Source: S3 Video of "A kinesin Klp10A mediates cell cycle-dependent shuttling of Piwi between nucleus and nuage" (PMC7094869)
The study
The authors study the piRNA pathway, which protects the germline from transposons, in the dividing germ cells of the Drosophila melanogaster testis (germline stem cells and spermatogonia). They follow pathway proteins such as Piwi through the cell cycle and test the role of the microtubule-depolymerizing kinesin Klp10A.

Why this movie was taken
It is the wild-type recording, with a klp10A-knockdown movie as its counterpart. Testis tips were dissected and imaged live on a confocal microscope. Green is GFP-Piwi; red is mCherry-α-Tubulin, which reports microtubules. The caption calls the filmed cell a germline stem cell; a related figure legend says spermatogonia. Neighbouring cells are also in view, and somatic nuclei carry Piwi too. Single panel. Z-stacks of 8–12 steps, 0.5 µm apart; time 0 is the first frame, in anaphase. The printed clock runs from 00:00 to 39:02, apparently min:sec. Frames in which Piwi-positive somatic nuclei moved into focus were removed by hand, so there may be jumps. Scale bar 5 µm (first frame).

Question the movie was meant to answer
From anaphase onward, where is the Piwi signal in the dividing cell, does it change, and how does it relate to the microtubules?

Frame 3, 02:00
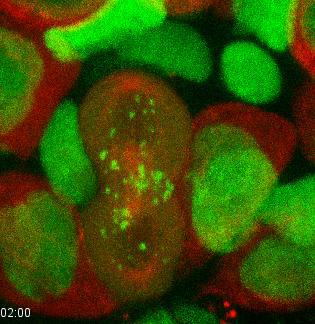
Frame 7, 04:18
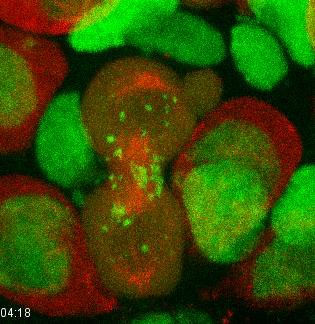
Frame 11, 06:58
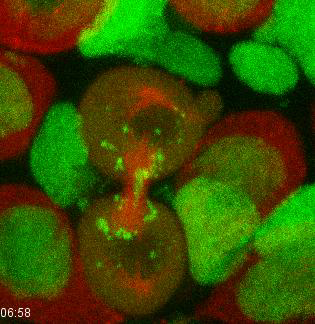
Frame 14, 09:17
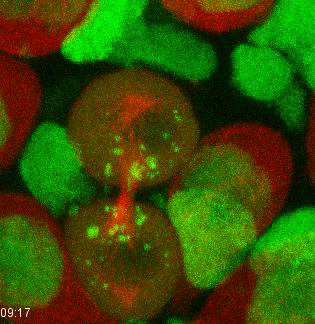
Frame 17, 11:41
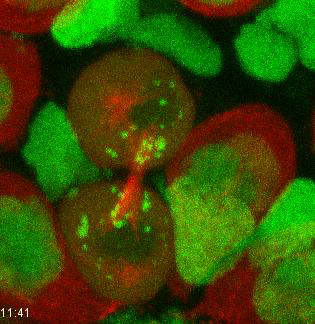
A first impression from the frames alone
One Piwi focus stays over the re-forming nucleus for about 19 minutes and fades as diffuse nuclear Piwi rises. Frames: in most close-ups from about 02:00 to 19:39, one discrete focus, at times two, overlies this tubulin-poor zone. It keeps its place through furrowing, nuclear growth and the start of the daughters' pivot. It is only a faint speck at 20:21-21:03, while cytoplasmic granules in the same cell stay bright. The notes favour granules above or below the nucleus, but a passive overlap would be expected to slide off when the cell turns and focus drifts. Inference: a granule may be enclosed at envelope sealing, or bound to chromatin, and lose Piwi sooner in the nucleoplasm than its cytoplasmic counterparts. That would suggest that the compartment sets when a granule releases Piwi. Identity of the focus between frames is not certain, especially around 14:25-16:51.

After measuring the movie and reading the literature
Piwi dots over a newborn nucleus, unproven inside
Bright Piwi dots do lie over a newborn nucleus in one filmed cell, but they cannot be shown to be one dot lasting 19 minutes or to be inside the nucleus, and they are most likely ordinary granules on its surface.

Two needed tests could not be run: no z-stack or lamin marker shows whether the dot is inside the nucleus, and this movie has no Vasa. A third, whether it is one dot throughout, was run and stayed unresolved.

When fly male germ cells divide, Piwi joins nuage granules and later returns to the new nuclei. The first reader saw one Piwi focus over one daughter's re-forming nucleus for about 19 minutes, fading as nuclear Piwi rose, and suggested a granule trapped inside.

What is seen: in most frames from 3 to 24 a spot well above noise lies in the tubulin-poor zone, though not in frames 10 and 20. It is followed in 7 of 7 links from frame 2 to 9, about five minutes. After that the chain breaks repeatedly. In the best-supported exchange, a granule from beside the dark zone becomes the focus of frame 14. A second exchange at frames 16-17 is clear to my eye, but my two numerical fits disagree. My tracker recovers only 156 of 253 ordinary granules, against 18% by chance, so missed links do not prove exchanges. Nineteen minutes of one object is not established; nor is it disproved.

The late fade favours the reader in part. From frame 21 to 26 the central spot keeps 32% of its signal, while 5 of 6 other chained granules keep 72-99%. Yet a spot at the nuclear edge keeps only 42%, the central loss is mostly one step at frames 24-25, and 3 of 5 links in that stretch fail.

Two results favour surface nuage. Depth is compressed: a microtubule bundle overlies the other daughter's closed nucleus 1.4-1.6 µm inside its outline, and neighbouring nuclei overlap. And in S1 Video 13 of 13 Piwi spots over inner nuclear discs, in 3 of 4 nuclei, coincide with Vasa, the nuage marker (10% for random points), while 52 of 67 Vasa spots there have no Piwi. These are repeated views of few cells. They show that such spots are nuage losing Piwi in place, not on which side of the envelope they lie; Fig 3 shows interphase nuage proteins only around the rim.

The source paper reports the release of Piwi and its nuclear return. Its Fig 5C, from this movie, shows two unannotated spots over the nucleus that are no longer evident two minutes later. Known nuclear germ granules in embryonic germ cells depend on Oskar's nuclear localisation signal.

I infer surface nuage seen through a flattened image, about 82%. Enclosure remains possible, about 9%, for this one cell.

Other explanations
1) Granule enclosed at envelope sealing, losing Piwi faster in the nucleoplasm: about 0.09. For: 5-min early track, late spot 1.5-1.7 µm inside the outline, faster late fade. Against: no continuous track from the early to the late spot; the nuclear-edge spot also falls to 42%; Vasa spots over S1 nuclei do not remain.
2) Chromatin-bound or nucleolar Piwi body: about 0.06. For: Piwi concentrated in the nucleolus in ovary (PMC7037970, abstract only). Against: the late spot fades as nuclear Piwi rises; 13 of 13 S1 spots carry Vasa.
3) Noise or compression: about 0.03. Against: integrated z 18-40 in frames 19-24; frames 25-27 are less secure (z 8-11).
Focus change or bleaching could cause part of the late fade under any of these: the central loss is mostly one step at 24->25; the field's 95th-percentile green fell only 164->161 over frames 21-26.

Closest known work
Nearest, PMC7094869 (source, opened): same movie and the same loss of Piwi from Vasa-positive nuage as nuclear Piwi rises; differs in placing release at the central spindle and not discussing spots over the nucleus. Left as new: only an untested possibility that one granule was enclosed.
PMC6191285 (opened, passages): true nuclear germ granules in embryonic primordial germ cells, dependent on Oskar's nuclear localisation signal; different cells and origin.
PMC3055801 (opened, passages): Vasa, Spindle-E and Aub on germline mitotic chromosomes; explains granules near chromatin, not enclosure.
PMC7037970, PMC10412688, PMC9002060: abstracts only.

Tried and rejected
My first reading, that several definite identity swaps refute the focus, was too strong: the positive control recovers only 62% of ordinary granules, and the 16->17 swap did not replicate. Automatic nuclear outlines are rough in frames 5-8, 13 and 16. The first microtubule-overlay threshold missed the visible bundle and was replaced by line profiles. S1 automatic nuclear masks were incomplete and were replaced by hand-placed circles. By eye, the S1 lower-left spot at the nuclear edge in frame 19 again overlies the disc in frames 20-21, so it is not used as a one-way slide to the rim.

